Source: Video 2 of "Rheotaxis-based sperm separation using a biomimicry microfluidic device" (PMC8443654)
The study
The authors built a PDMS-on-glass microfluidic channel, 100 µm deep, with oval-shaped micropockets along its side walls, modelled on microgrooves of the fallopian tube. They push human semen through it with a syringe pump and test how sperm respond to flow and to the shape of the walls.

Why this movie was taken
To record sperm motion in the device next to a micropocket. Unstained human sperm are seen by ordinary light microscopy (10x objective, camera on the eyepiece) as small dark specks; the thick dark lines are channel walls. Single view, no fluorescence. Recording was at 16 frames per second; the 400 frames would be about 25 s if none were dropped. No clock or scale bar is visible in the two frames seen. A red dot and white and green lines are drawn on the image; they look like tracking marks for individual sperm (heads were tracked by hand in ImageJ), but the colours are not explained. The main test flow was 2 µL/min; the flow rate, flow direction and which pocket is shown are not stated for this file.

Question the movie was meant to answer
How do sperm move near and inside a micropocket, relative to the walls and any flow?

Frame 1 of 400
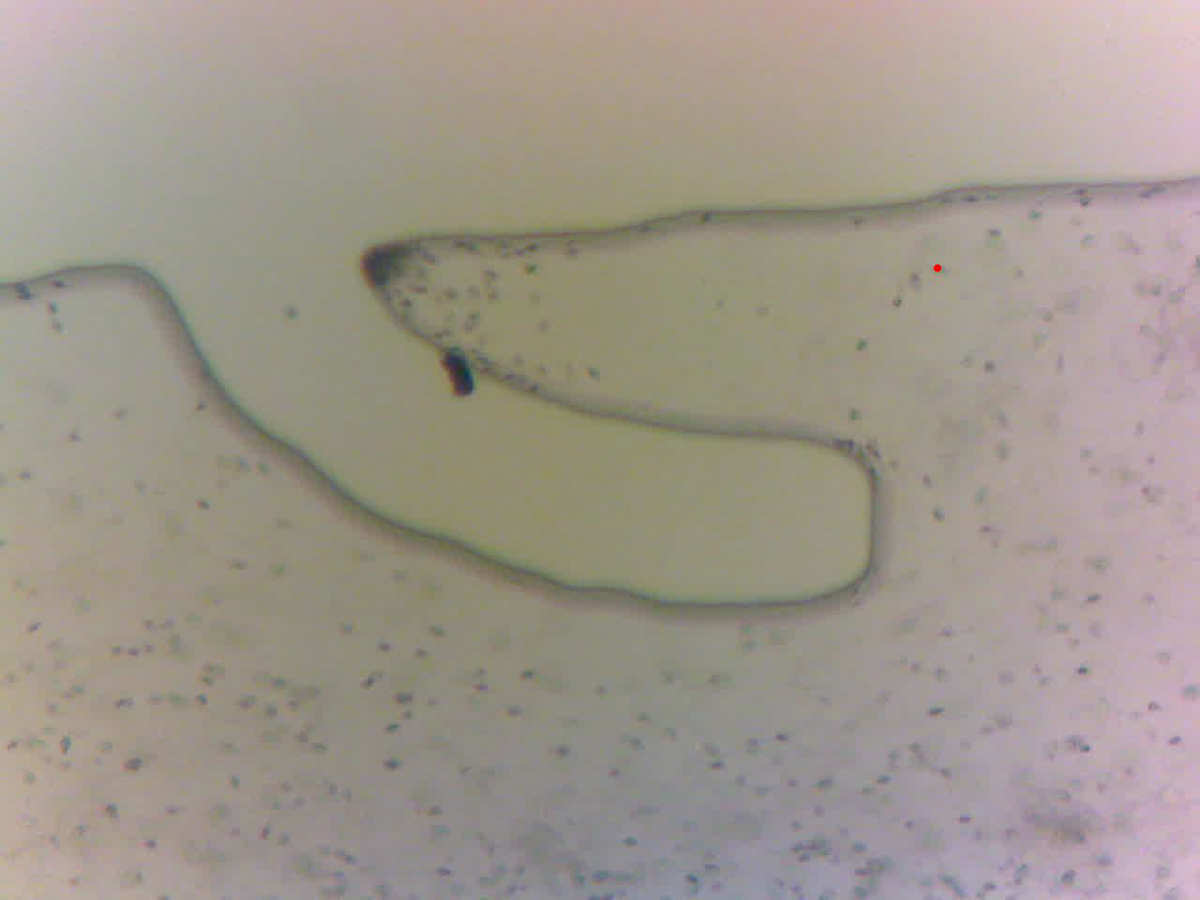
Human sperm are swimming cells being tested here against walls and flow. Dynein motors bend each flagellum and push the head forward; at this magnification only heads resolve, as dark specks. Known from other work, sperm near a surface tend to swim along it, leave it at sharp convex corners, collect in concave ones, and in shear often turn upstream (rheotaxis). The pocket imitates a fallopian-tube groove, so the experiment asks whether such a recess, probably sheltered from the main stream, draws in and holds sperm.

At the start, sperm crowd the main channel, while the cell-free finger of PDMS separates it from a pocket that opens beside the finger's rounded end and narrows to a blind tip. Sperm are already inside: they are sparse through the pocket's middle but packed at the tip, with others along its walls and at the finger's rounded corner. That distribution fits wall-following cells that reached a dead end and failed to turn back, though dead or stuck cells left by earlier filling could produce the same cluster. The dot near the mouth probably marks one sperm chosen for tracking. One frame cannot show which cells are motile, or whether fluid is moving.

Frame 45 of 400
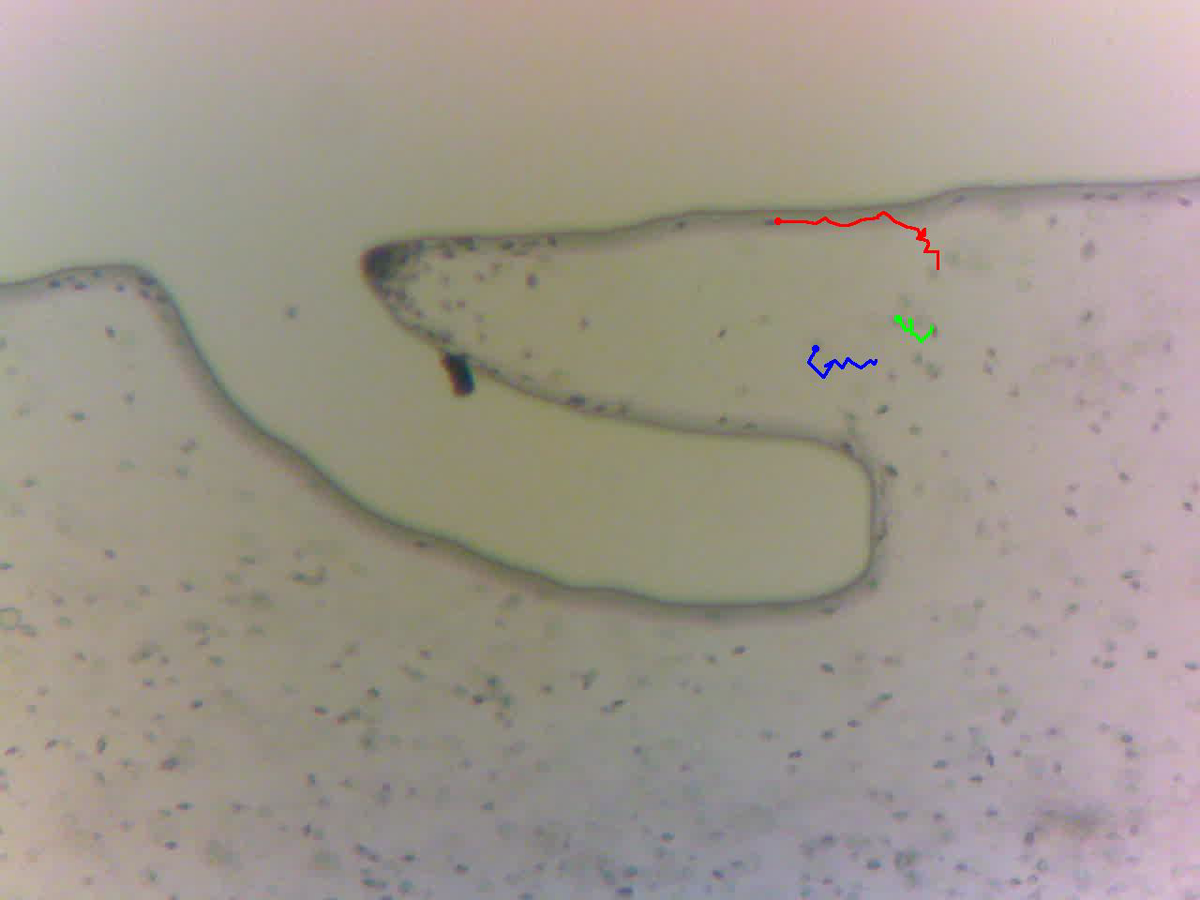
Sperm are entering the pocket, and the first marked cell shows wall capture: in about 1.5 s it crosses obliquely from the mouth to the pocket's outer wall, then turns and follows that wall toward the blind tip. It covers more ground along the wall in the last third of the interval than during its whole approach. Probably its flagellum keeps pushing the head against the PDMS, holding it there; the apparent speed-up may mean it had been swimming partly through the channel's depth.

A stream is already running outside: heads in the main channel drift together from the finger's base toward its free end, so the cell following the wall advances against that direction. Two more marked sperm, away from the walls, also head inward; one makes a sharp turn, while the other advances little. Such different paths in neighbouring cells favour self-propulsion over shared drift, although a slow eddy could help. Their zigzags may combine head yaw, undersampled at 16 frames per second, with hand-tracking error.

The tip stays packed, but the group at the finger's corner has thinned and rearranged, so at least some of those cells were not stuck.

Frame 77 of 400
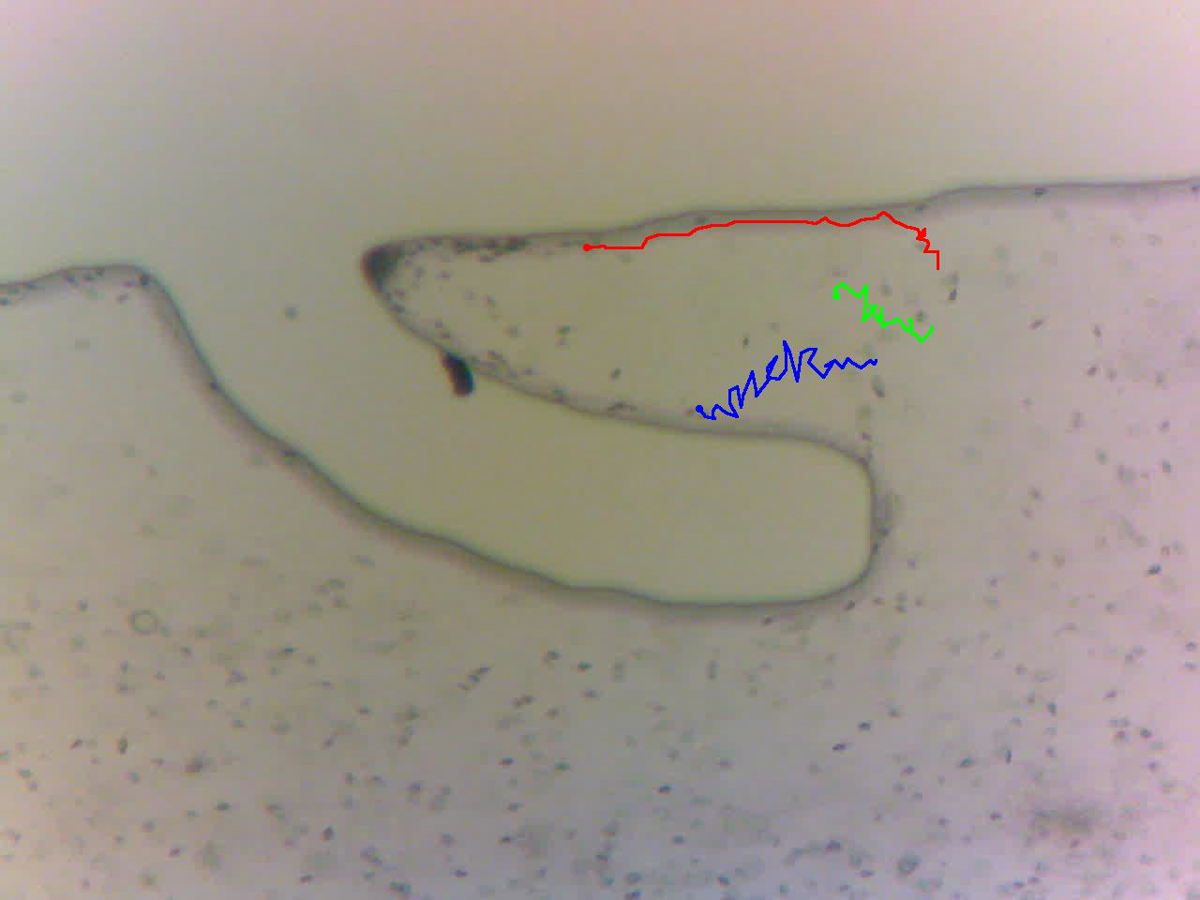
The sperm keep advancing into the pocket, and wall guidance is proving the efficient route. Over about 2 s the wall-following cell runs at a nearly constant pace along the outer wall, stays with it through a gentle bend, and approaches the crowded tip. Its net advance is about one and a half times that of the cell crossing the pocket's middle and about three times that of the one near the mouth. Fluid is slowest beside a wall, so drift alone would not readily make this cell the fastest; its own flagellar thrust is the better explanation.

The middle cell zigzags widely while heading obliquely toward the finger's inner wall, which it has almost reached, so the next test is whether that wall captures it too. Probably its wide swings are head yaw plus tracking error, and contact with a wall damps them, but intrinsic differences in vigour could also explain the contrast. The tip remains packed, with cells lining both walls leading to it.

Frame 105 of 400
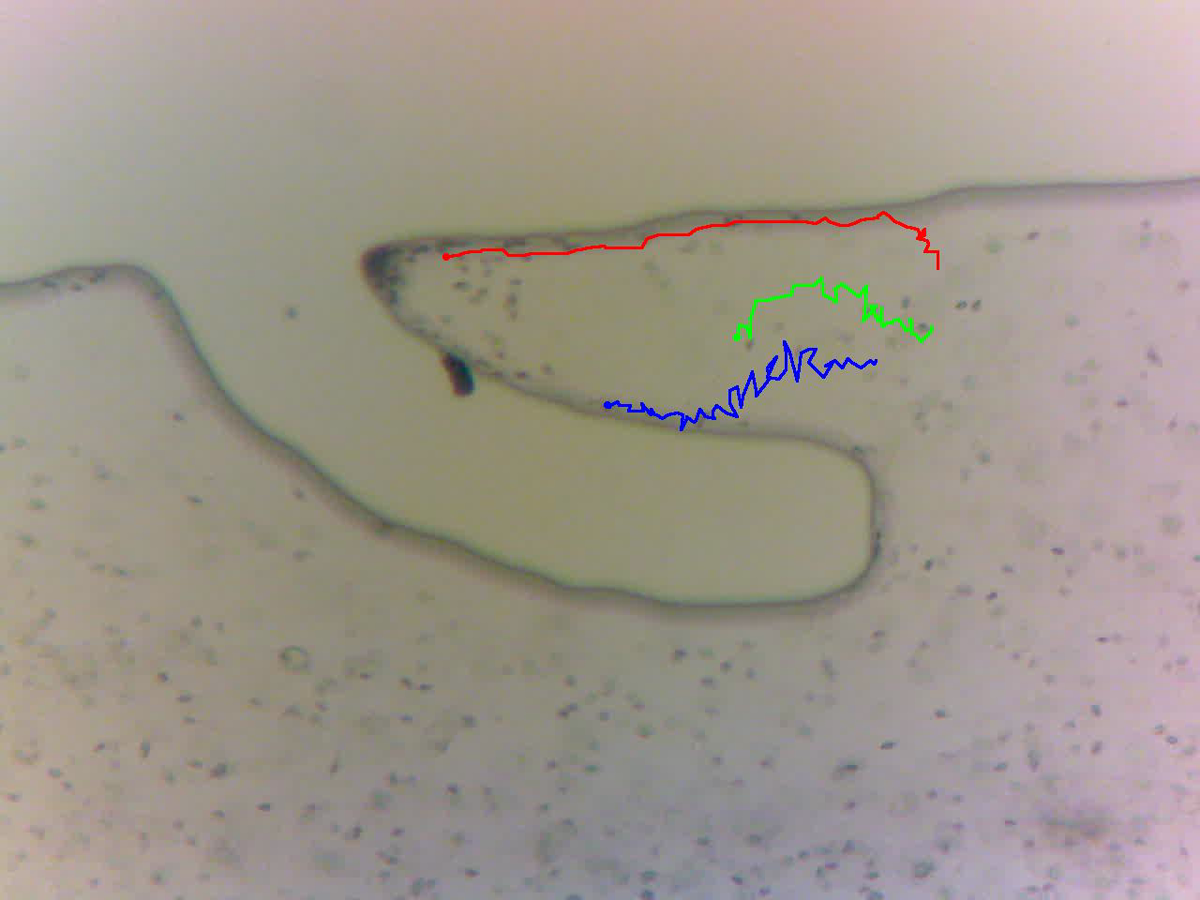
The finger's inner wall has now captured a second marked sperm: the cell that crossed mid-pocket touches it after about half a second, then turns and follows its curve toward the blind tip. Its zigzags shrink after contact, which fits the guess that a wall restrains head yaw, though hand-tracking error may shrink too. Contact does not make it faster. It makes the smallest net advance of the three, so the earlier claim that walls are the efficient route looks too strong; walls set direction, while flagellar vigour probably sets pace.

The first cell keeps heading toward the tip, now slightly off the outer wall, perhaps because other sperm line that wall. The third cell swims on through mid-pocket, gradually nearing the finger. A sudden dip in its track toward the finger is probably a marking slip, not a turn: the dip lands on a stationary unmarked head, while a second hand-trace of the same recording runs smoothly past it.

Cells just inside the tip have rearranged while the packed end persists, so some there remain mobile.

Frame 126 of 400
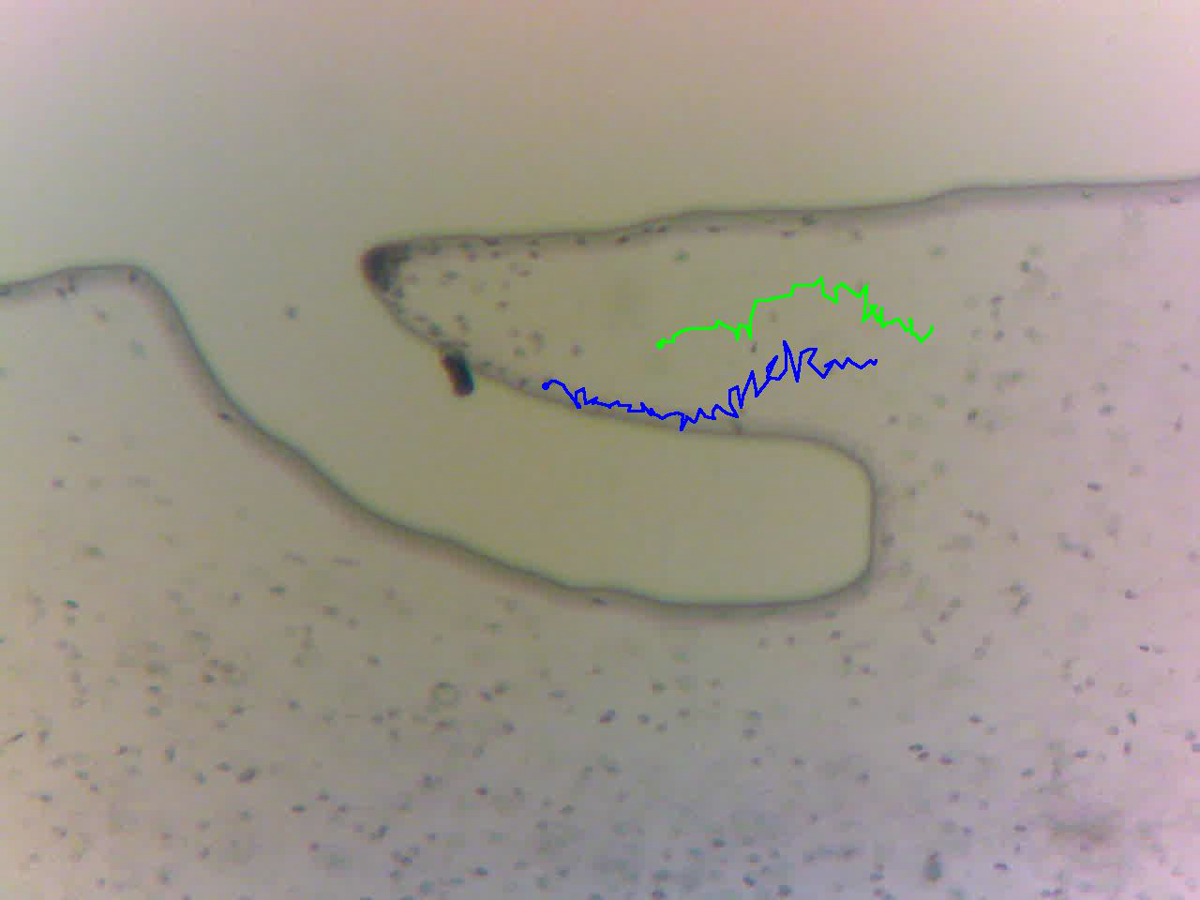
The first marked sperm's track now reaches the blind tip: it slows as it enters the packed heads and then ends, probably because the cell can no longer be singled out. The tracked route ends at the apex; lasting retention is not shown.

A large round body, probably a non-sperm cell or debris without a flagellum, reports the main stream. It drifts from the finger's base toward its free end in a surge, then slows to roughly half its peak pace, and heads elsewhere in the main channel speed up and slow with it, so the pump is probably driving the stream in pulses. The marked sperm advance the opposite way inside the pocket, while an unmarked neighbour beside the third cell's path stays put through the surge. That favours swimming in sheltered fluid, although the neighbour may be stuck. One eddy could hardly carry cells inward along both walls.

The second cell stalls beside the finger, swings off and back, then resumes along the curve. The third runs fairly straight through mid-pocket before slowing. Together these weaken my earlier idea that wall contact damps zigzags.

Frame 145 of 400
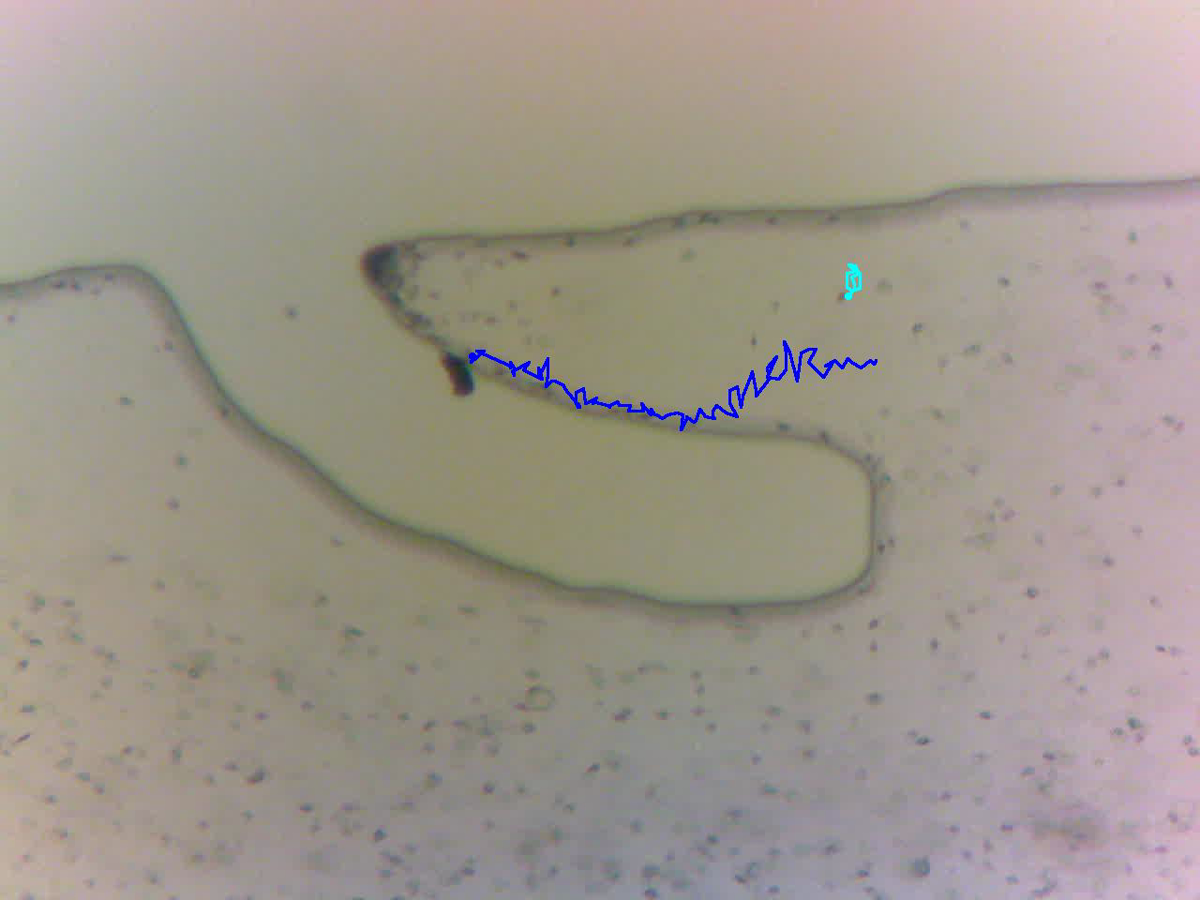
Sheltered fluid in the pocket lets sperm hold or change position by their own motility, and not every cell inside makes progress. A fourth marked sperm, first followed partway in from the mouth, draws tight loops for about a second and ends only slightly closer to the finger, while the round body in the main channel drifts roughly three times as far. This strengthens the case for weak pocket flow, though the cell could be tethered to the glass. Its loops probably reflect tight circling or non-progressive beating, but hand-tracking error could add to them.

The second sperm swings off the finger wall, hesitates, then surges along it to the narrow approach to the tip. Wall guidance therefore survives brief excursions, and its uneven pace suggests varying thrust or crowding. The third slows in mid-pocket while angling toward the finger; its track ends there, so neither wall capture nor arrival is shown. The tip remains packed.

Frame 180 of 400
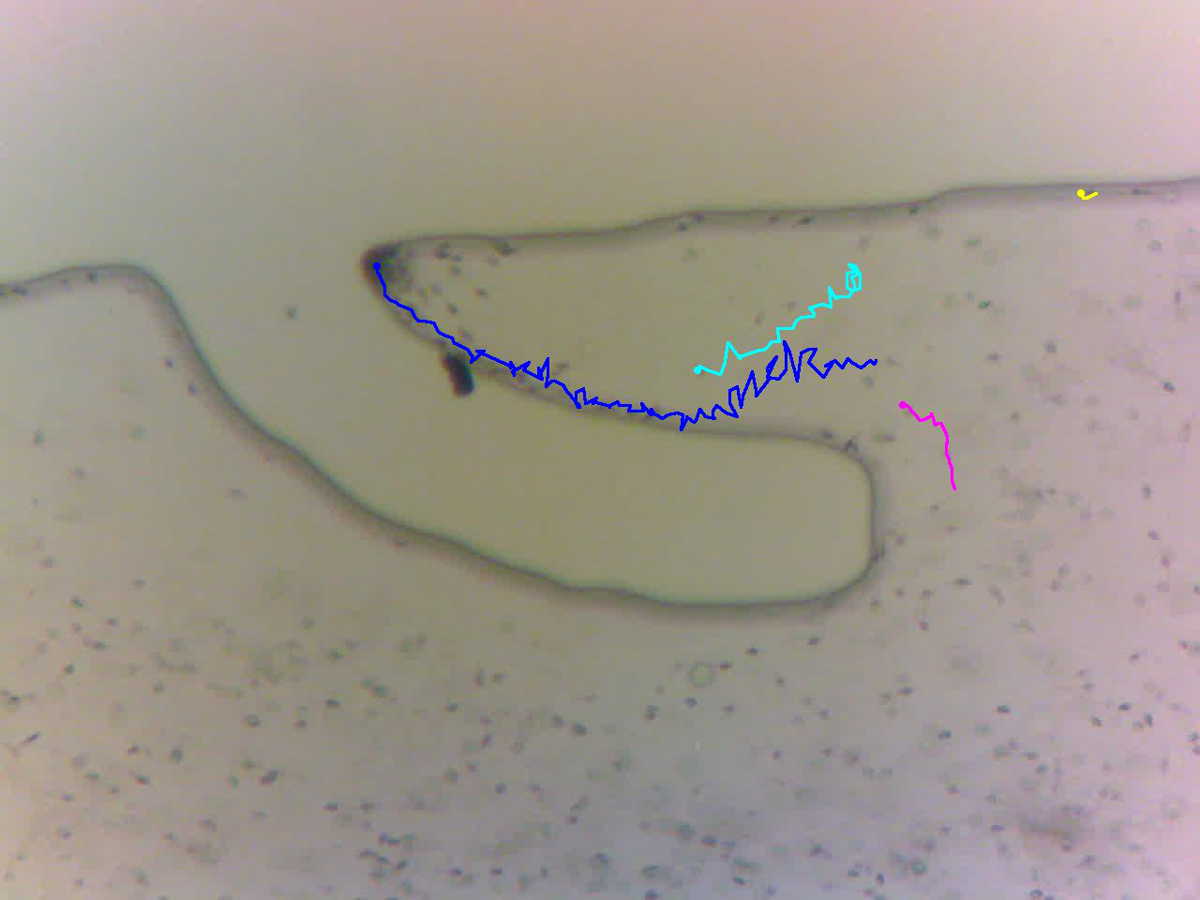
The pocket now exchanges sperm in both directions. The second sperm's track follows the finger's wall along a smoother path into the packed heads, so both walls can lead toward the same dead end. Neighbours overlap there, and a second hand-trace of the same recording leaves this cell short of the apex, so the moment it arrives is uncertain. Meanwhile several unmarked heads move the other way, from the crowded approach outward along the outer wall, so not every sperm deep in the pocket is held.

The fourth sperm breaks out of its loops and swims obliquely inward, covering about as much ground as the main-channel round body drifts the opposite way. This corrects my suggestion of tethering or non-progressive beating; its loops were a temporary state, perhaps a brief change in flagellar beat or release from a transient attachment.

A fifth sperm runs past the finger's free end, then bends around its corner into the mouth without touching the wall. Flow spreading into the mouth may aid its first leg, but the turn against the main-channel drift favours swimming, perhaps upstream steering. A sixth has only just been marked at the outer wall.

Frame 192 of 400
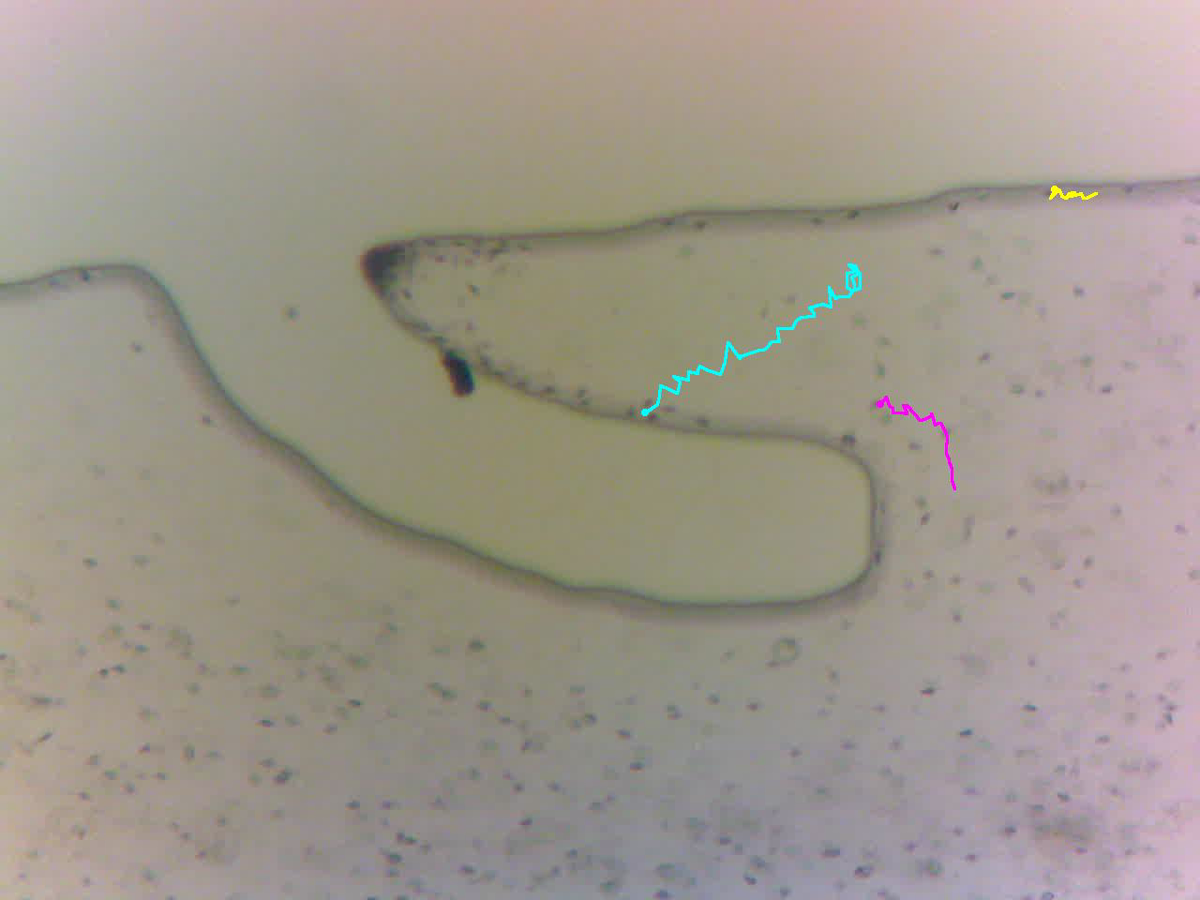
A third marked sperm, the fourth cell, now reaches the finger's inner wall, so the open-fluid route I described last time merges, for this cell, with the wall route. Over about 0.75 s it continues obliquely inward, covering roughly twice as much ground in the second half as in the first, and meets the wall beside unmarked sperm already lining it. The late gain may be stronger thrust or straighter swimming; hydrodynamic attraction to the surface is possible but unproven. Whether it turns tipward is the next test.

The fifth sperm creeps inward past the finger's corner without touching it, and the sixth makes similarly slow progress along the outer wall; each advances about a third as far as the fourth. Such differences again suggest individual vigour sets pace, though local flow may differ too. The main-channel round body keeps drifting the opposite way.

The tip stays packed, but the second sperm's track has ended there, so its retention cannot be tested.

